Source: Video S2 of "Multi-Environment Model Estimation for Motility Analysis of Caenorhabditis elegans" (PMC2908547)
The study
The authors present image-analysis software (MEME) that separates a nematode from its background and extracts its centreline ("skeleton"), and test it on films from different environments: crawling, swimming and microfluidic devices. The user outlines the worm and marks its width in a single image; the software learns intensity models of worm and background from that image and applies them to the sequence.

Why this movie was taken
It is the crawling example. One young adult wild-type (N2) C. elegans, about 1 mm long, is on an agar plate, filmed in greyscale with no fluorescent marker. Three panels show the same field: left, raw image; middle, binary segmentation (white = pixels assigned to the worm, black = background); right, raw image with the computed skeleton overlaid in red. Stated resolution 1/78 mm per pixel, acquisition 28 frames per second; 199 frames. No clock or scale bar is printed, and the panels may have been resized.

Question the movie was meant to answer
How does the worm's posture and position change on agar, and how well do the segmentation and skeleton match it from frame to frame?

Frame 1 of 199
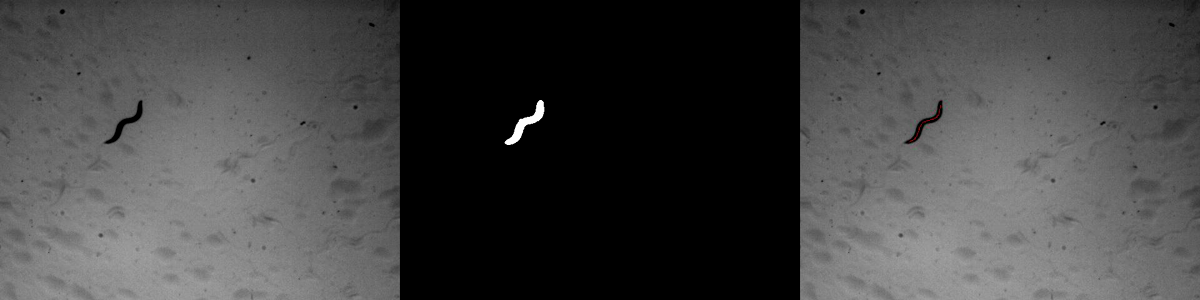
A crawling *C. elegans* moves by bending in the dorsoventral plane, and because it lies on its side on agar, these bends appear as a flat wave. From other work, four longitudinal strips of body-wall muscle pull on a pressurised body and elastic cuticle: cholinergic motor neurons excite muscle on one side while GABAergic neurons relax the opposite side. Proprioceptive coupling helps pass each bend to the next segment. Bends travel from head to tail for forward crawling and tail to head for reversal. A thin water film presses the worm into a shallow channel that resists sideways slip more than lengthwise sliding, so a travelling wave becomes thrust (PMC2430527).

Here the adult holds three alternating bends, the posture expected of crawling, with muscle probably shortened on the inside of each. One frame cannot show whether the wave is travelling, or which way. The lower end looks slightly finer in the raw image, but the difference is too small at this resolution to say which end is the tail.

The experiment asks whether software can follow this posture. The mask isolates one continuous worm from the marked agar and keeps all three bends, though it makes the body about a tenth too broad. The skeleton runs along the midline but stops some 6 to 8% of body length short of each tip.

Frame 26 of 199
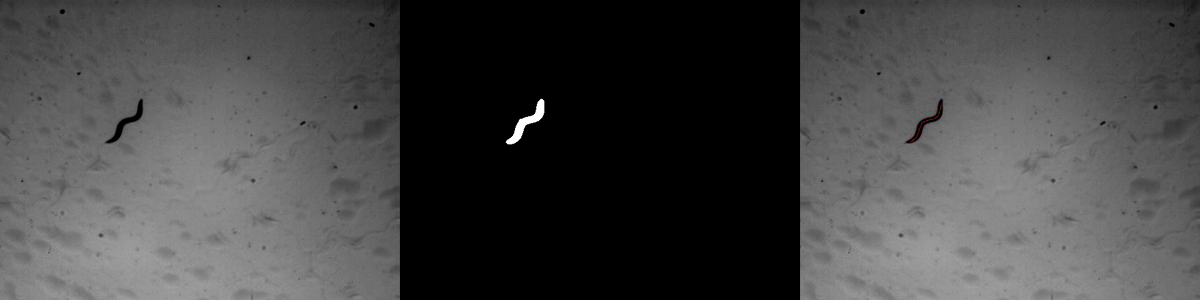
The worm is already sliding toward its upper end as the movie opens, then stops and turns round, so it makes almost no net progress in 0.9 s. It moves about 0.06 body length along its own axis, starting near 0.13 body length per second and slowing to a halt around frame 17. It then accelerates the other way and has recovered about half the distance by frame 26. Both ends shift together while the body stays within its own outline, so it threads through its own curve with almost no sideways slip, as expected if the agar resists lateral motion. The bending pattern shifts a little along the body and then starts to return.

From other work, AVB and PVC interneurons drive the forward circuit through B-type motor neurons, AVA drives reversal through A-type, and the two circuits inhibit each other (PMC5780044); a switch between them could explain the turnaround. The film may open on the end of one directed movement, but with the head unidentified it is unclear whether that was forward crawling or a reversal. The mask stays continuous through this small shift, and the skeleton follows it without reaching either tip.

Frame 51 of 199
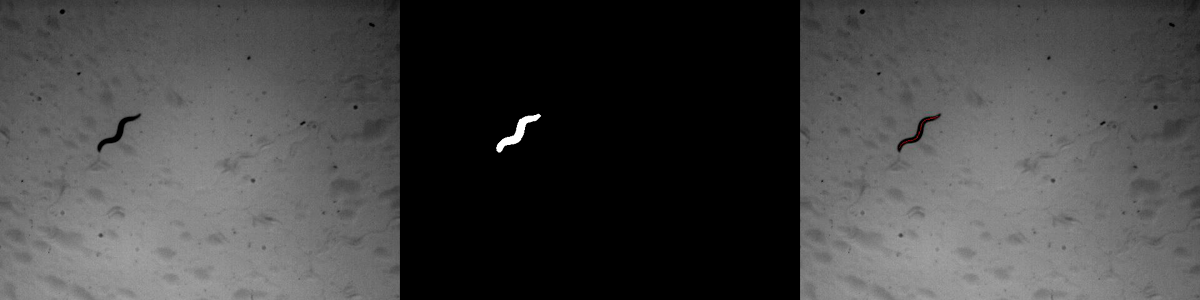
The worm now crawls steadily toward its lower end, so the turnaround in the last interval was the start of a sustained run. It reaches about 0.25 body length per second within the first third of a second and covers about a fifth of a body length in 0.9 s, an ordinary pace for this species on agar. The two inner bends stay almost fixed on the agar while the body threads through them. The leading end pushes outward and, from about frame 34, curls into a new bend, while the trailing end slides down to where its bend had been and that curve runs out. The wave therefore travels along the body from the lower end to the upper, with little slip.

From other work, B-type motor neurons drive head-to-tail waves and A-type neurons tail-to-head ones. Which set is active depends on which end is the head. The upper end is now the finer one, the opposite of the first frame, so taper does not settle it, though the sustained advance makes forward crawling plausible. The mask shows both the new bend and the lost one; the skeleton enters the new bend but leaves out the last tenth or so of the leading end.

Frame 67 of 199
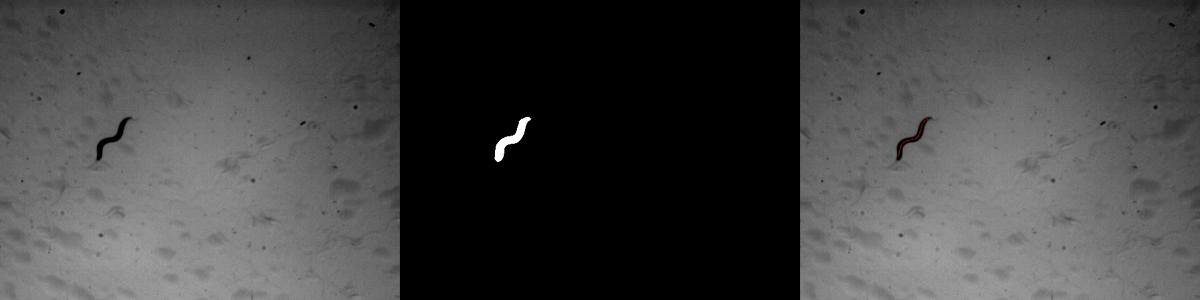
The worm keeps crawling toward its lower end at a steady pace, covering 0.15 body length in 0.57 s. The leading part lengthens beyond the shallow curl of the last interval, so the curl becomes a full bend. That bend and the two behind it stay nearly fixed on the agar while the body slides through them. From about frame 61 the foremost tip begins to turn to the opposite side, so muscle on that side is probably already taking over while the previous bend passes back. At the other end, the segment beyond the rearmost bend shortens to a small hook as the body is drawn out of it. Bends thus form at the front and run out at the back, again with little sideways slip.

The leading end looks blunt and the trailing end fine in these frames, which fits forward crawling driven by B-type motor neurons, but the apparent taper has already changed with posture and is weak evidence. The mask stays continuous and keeps the trailing hook, whereas the skeleton stops before that hook and short of the leading tip.

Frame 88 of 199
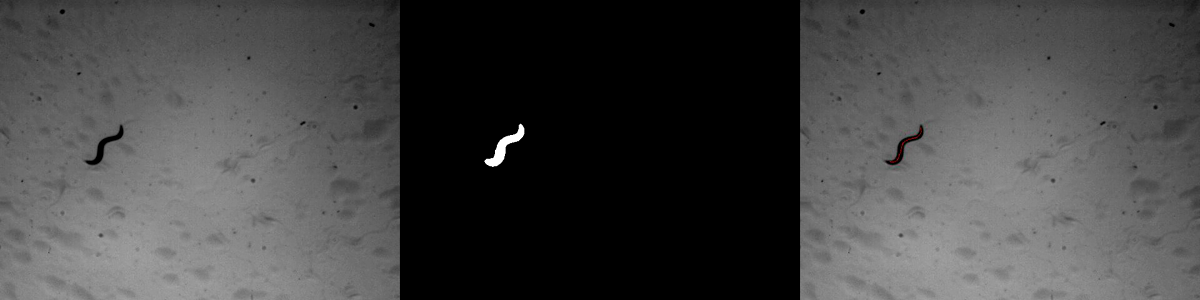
The worm keeps crawling toward its lower end, covering about 0.2 body length in 0.75 s, while its leading end builds a bend on the opposite side. The tip, already turning as the interval opens, is clearly angled by about frame 72 and has curled into a full hook by frame 88. Muscle on the inside of this hook has probably taken over contraction, with the opposing side relaxed. The two bends behind it stay nearly fixed on the agar as the body threads through them. The trailing tip is drawn out of its old hook, passes through a straight posture and rounds the next bend, so its curvature reverses as the wave runs off the back.

Behind the trailing end a faint line is left where the rear of the body had lain, probably a groove in the agar or its water film, which fits a worm pressed into its own track. Both ends now look finely tapered in the raw image, so the shape does not identify the head; the sustained run favours forward crawling without proving it. The mask stays continuous but now broadens the body further, to roughly a fifth too large in area, while the skeleton follows the reversed curvature at both ends without reaching the leading tip.

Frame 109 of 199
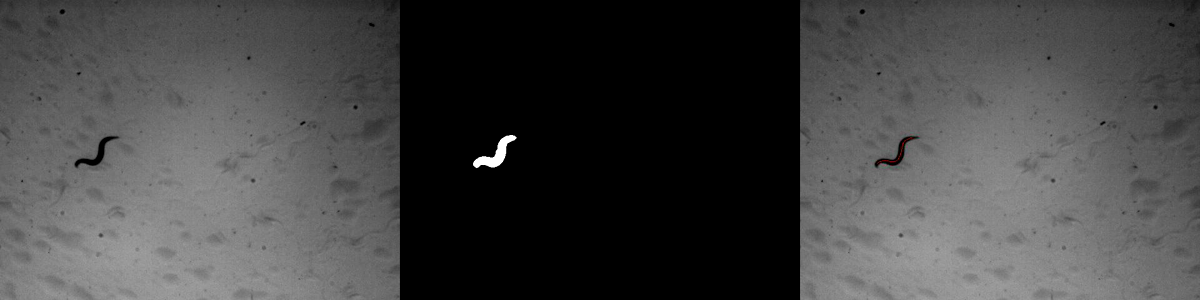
The worm keeps crawling toward its lower end at an unchanged pace, about 0.2 body length in 0.75 s, and starts another alternation of bending at the front. The hook formed in the last interval stays almost fixed on the agar and becomes a full body bend as the leading end extends beyond it. From about frame 92 that end curves the opposite way, forming a small hook by frame 109. Successive opposite bends at the front therefore start about 1.1 s apart, suggesting a full cycle slightly over 2 s, or near 0.47 Hz, the usual frequency of forward crawling on agar in other work (PMC7986531). The side of muscle contraction at the front has probably switched again, while the earlier bend is passed backward relative to the body.

At the rear, the old hook shrinks, straightens by about frame 105 and then follows the next bend. This trailing end looks finely drawn out in the raw image, modestly favouring tail and thus forward crawling. The mask outlines both reversals but is more than a fifth too large in area. The skeleton barely enters the small leading hook and omits the fine trailing tip, so the newest curvature is only partly recorded.

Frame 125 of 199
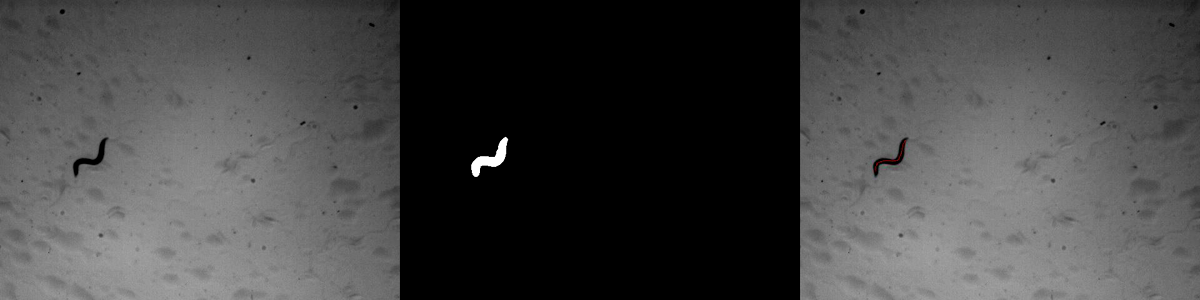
The worm keeps crawling toward its lower end, covering about 0.15 body length in 0.57 s, while its front deepens the bend begun in the last interval. The leading end turns progressively until it lies almost at right angles to the segment behind, then extends along this new line. Muscle on the inside of this bend has probably stayed contracted while proprioceptive coupling recruits the segments that follow.

The next bend back stays nearly fixed on the agar as the body threads through it. The trailing end is drawn steadily out of its hook and by frame 125 is nearly straight, so the wave is again running off the back.

By frame 125 the foremost tip has lost its curvature, about 1.2 s after this bend began, so the next switch of side is due and the half-cycle is slightly longer than the one before. The mask stays continuous but broadens the whole body, by about a quarter in area; the skeleton rounds the sharper bend but leaves out nearly a tenth of the body at the leading end.

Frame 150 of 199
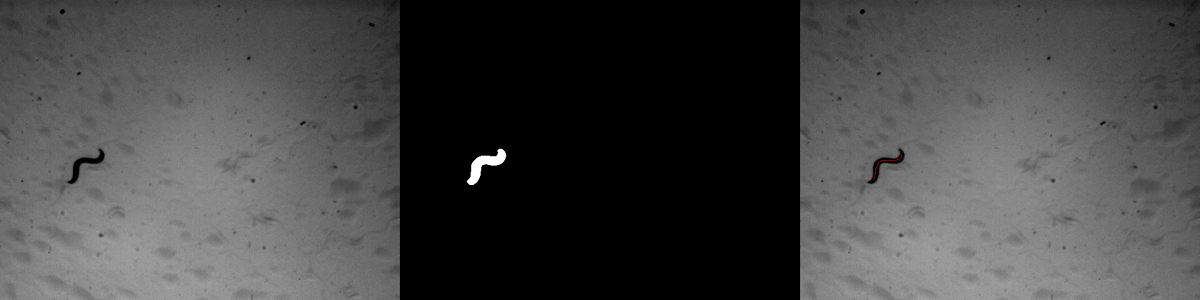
The worm keeps crawling toward its lower end but slows, to about 0.18 body length per second between frames 128 and 148, and covers 0.18 body length in about 0.9 s while it makes the next opposite bend at the front. The leading tip turns to the other side almost as the interval opens, is clearly angled by frame 134 and forms a shallow hook by frame 150. Muscle on that side has probably begun contracting as the opposing side relaxes.

The bends behind stay nearly fixed on the agar while the body threads through them. The trailing end loses its slight outward lean by about frame 133 and curls tightly inward as it is drawn into the rearmost bend, so its curvature reverses again.

Front bends on the same side began near frames 61 and 126, a cycle of about 2.3 s. The two half-cycles within it were similar, 1.1 and 1.2 s, and the first had been about 1.0 s, so the rhythm is gradually slowing and no side is clearly favoured. The wave slows with the body, as expected when there is little slip. The mask fills the trailing curl into a blunt knob, and the skeleton stops where that curl begins and more than a tenth short of the leading tip, so both tightly bent ends are missing from it.

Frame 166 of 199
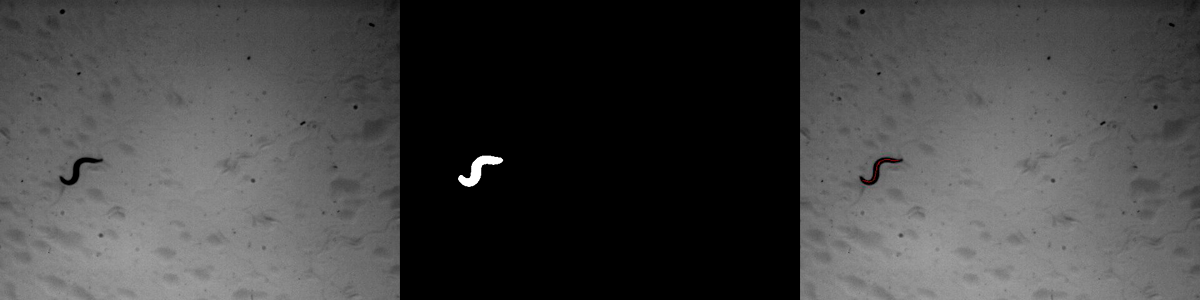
The worm keeps crawling toward its lower end and regains its earlier pace, covering about 0.15 body length in 0.57 s with a peak near 0.3 body length per second, so the slowing in the last interval was temporary. The leading end deepens its shallow bend into a full hook by frame 166, and muscle along the inside has probably been recruited progressively as the bend passes back from the front. The next bend back stays nearly fixed on the agar, so the body still slides along its own track with little sideways slip.

Meanwhile the trailing hook shrinks and is almost straight by frame 166. The bend at the rear has now changed to the same side at about frames 102 and 168 when measured a little in front of the tip, a cycle of about 2.35 s and close to the 2.3 s at the front, as expected if one wave traverses the whole body.

Once straight, the trailing tip looks somewhat finer than the leading end, which modestly favours tail and forward crawling. The mask loses its blunt knob and recovers part of this taper. The skeleton follows the main bends but ends about 6% of body length before each tip, and in frames 155 to 160 it still leaves out the trailing hook.

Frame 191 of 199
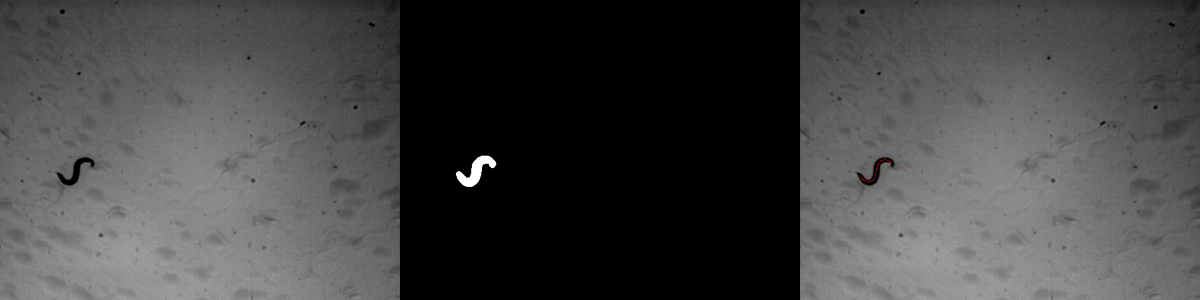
The worm stops its long run: it crawls on toward its lower end, slows sharply after about frame 176 and comes to a halt near frame 183, having covered about a tenth of a body length. As it slows, the leading end extends beyond its hook, which stays nearly fixed on the agar, and the trailing end curls into the rearmost bend.

At the front, the next opposite bend does start near frame 176, but late, about 1.8 s after the last switch compared with 1.0 to 1.2 s before. It is only a slight outward flare in the foremost tenth of the body; it never passes back and has almost gone by frame 191. The forward rhythm is therefore interrupted while a new bend is being attempted.

From frame 183 the leading tip withdraws slightly, by about 0.02 body length, while the trailing hook deepens and lengthens, as if the body were starting to slide back along its track. The shift is too small to prove a reversal, but both ends agree. If the trailing end is the tail, command drive may be shifting from AVB toward AVA, with A-type motor neurons beginning to bend the rear; a simple pause remains possible. The mask thickens the fine trailing hook into a blunt knob, and the skeleton, though continuous, leaves out most of that hook.

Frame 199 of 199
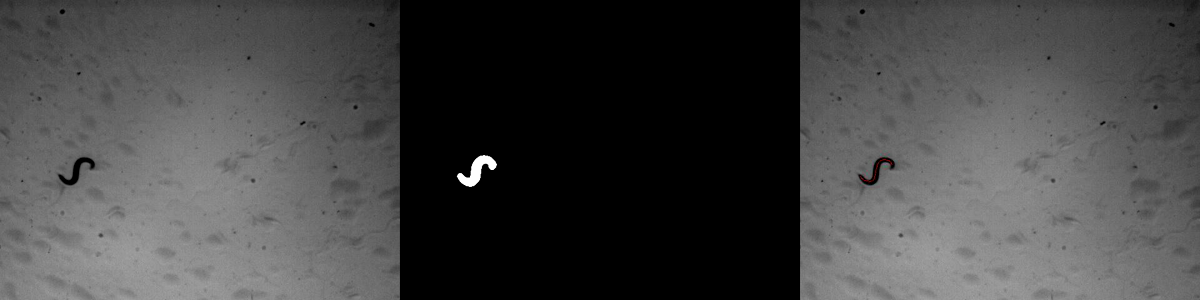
The worm slides back along its own track, so the small shift that began near frame 183 looks like the start of a reversal rather than a simple pause. Over about 0.29 s it moves back about 0.04 body length, near 0.15 body length per second and still gathering speed, slower than the earlier run. The leading tip draws back toward its bend and loses the last of its weak outward flare, while the trailing hook lengthens and curls further inward. The two main bends stay nearly fixed on the agar, so sideways slip remains small, and relative to the body the bends are now shifting toward the leading end, opposite to the run.

If the trailing end is the tail, as the long run and its slightly finer tip suggest, AVA-driven A-type motor neurons are probably taking over from AVB and B-type neurons, with rear muscle extending the bend there. The movie ends before a full backward wave could confirm this.

The mask still blunts the trailing hook and is about a quarter too large in area; the skeleton stays continuous but stops before the curled trailing tip.

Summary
*C. elegans* crawls by passing dorsoventral bends along its body. From other work, excitatory motor neurons contract muscle on one side while inhibitory neurons relax the other, and proprioception helps carry each bend onward. Agar resists sideways slip more than lengthwise sliding, so the wave gives thrust.

The worm was already sliding toward its upper end when the movie opened; it moved about 0.06 body length and stopped near 0.6 s (frame 17). From then to 6.5 s (frame 183) it crawled toward its lower end, at about a quarter of a body length per second once under way, with a brief slowing near frames 128 to 148. Bends formed at the front and ran off the rear while those between stayed nearly fixed on the agar. The cycle was about 2.1 s, lengthening to 2.3 s or slightly more. At the end the front began a weak, late opposite bend that did not spread, the worm stalled, and it then slid back about 0.06 body length by 7.1 s.

The run was probably forward and the backsliding an incipient reversal. Head identity remains an inference: both ends taper almost equally at this resolution, and the run, about 1.4 body lengths along its track, is within reach of a long reversal (these average over one body length during local search, PMC8570696).

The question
The movie answers the question of posture and position clearly. The worm keeps two to three alternating bends and moves a little over one body length overall; frames 1, 67, 109 and 166 show the wave replacing its posture, and frames 183 to 199 the backsliding.

It answers the software question partly. The mask is a single body in every frame and excludes the marked agar. However, it becomes too broad: its area exceeds that of the dark body by about 10% at first and 26% from about frame 120, although the worm itself does not grow, and it fills tight hooks into knobs. The skeleton follows the main bends but typically stops about 7% of body length short of each tip, and more at tight hooks (frames 109, 150, 155 and 191). Length and tip curvature taken from it would therefore be underestimated, and new bends would register late. Without manual tracings these errors are estimates, and coiling or self-contact was not tested.

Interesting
1. The body becomes progressively more bent: its end-to-end distance falls by about 10% by frame 88, 20% by frame 166 and 44% by frame 199, and mean curvature nearly doubles. Much of this happens during steady crawling, so the stall alone does not explain it. Bending may deepen before a reversal, or the worm may be changing gait. I am confident of the change, not the cause. Curvature could be aligned to many reversals, with AVA and AVB calcium imaged alongside.

2. The intervals between opposite front bends lengthened in order, about 1.0, 1.1, 1.2 and finally 1.8 s for the weak last one. This suggests a rhythm running down before the stall rather than a bias to one side. My confidence is moderate for the trend and low for its meaning, with one run measured. Longer tracks could test whether half-cycles lengthen before spontaneous reversals.

3. The initial slide and final backsliding both occur with the main bends nearly fixed on the agar, suggesting that direction can change without rebuilding posture. I am moderately sure, since both shifts are small. Space-time maps of curvature in many worms could test it, with optogenetic AVA activation at chosen wave phases.

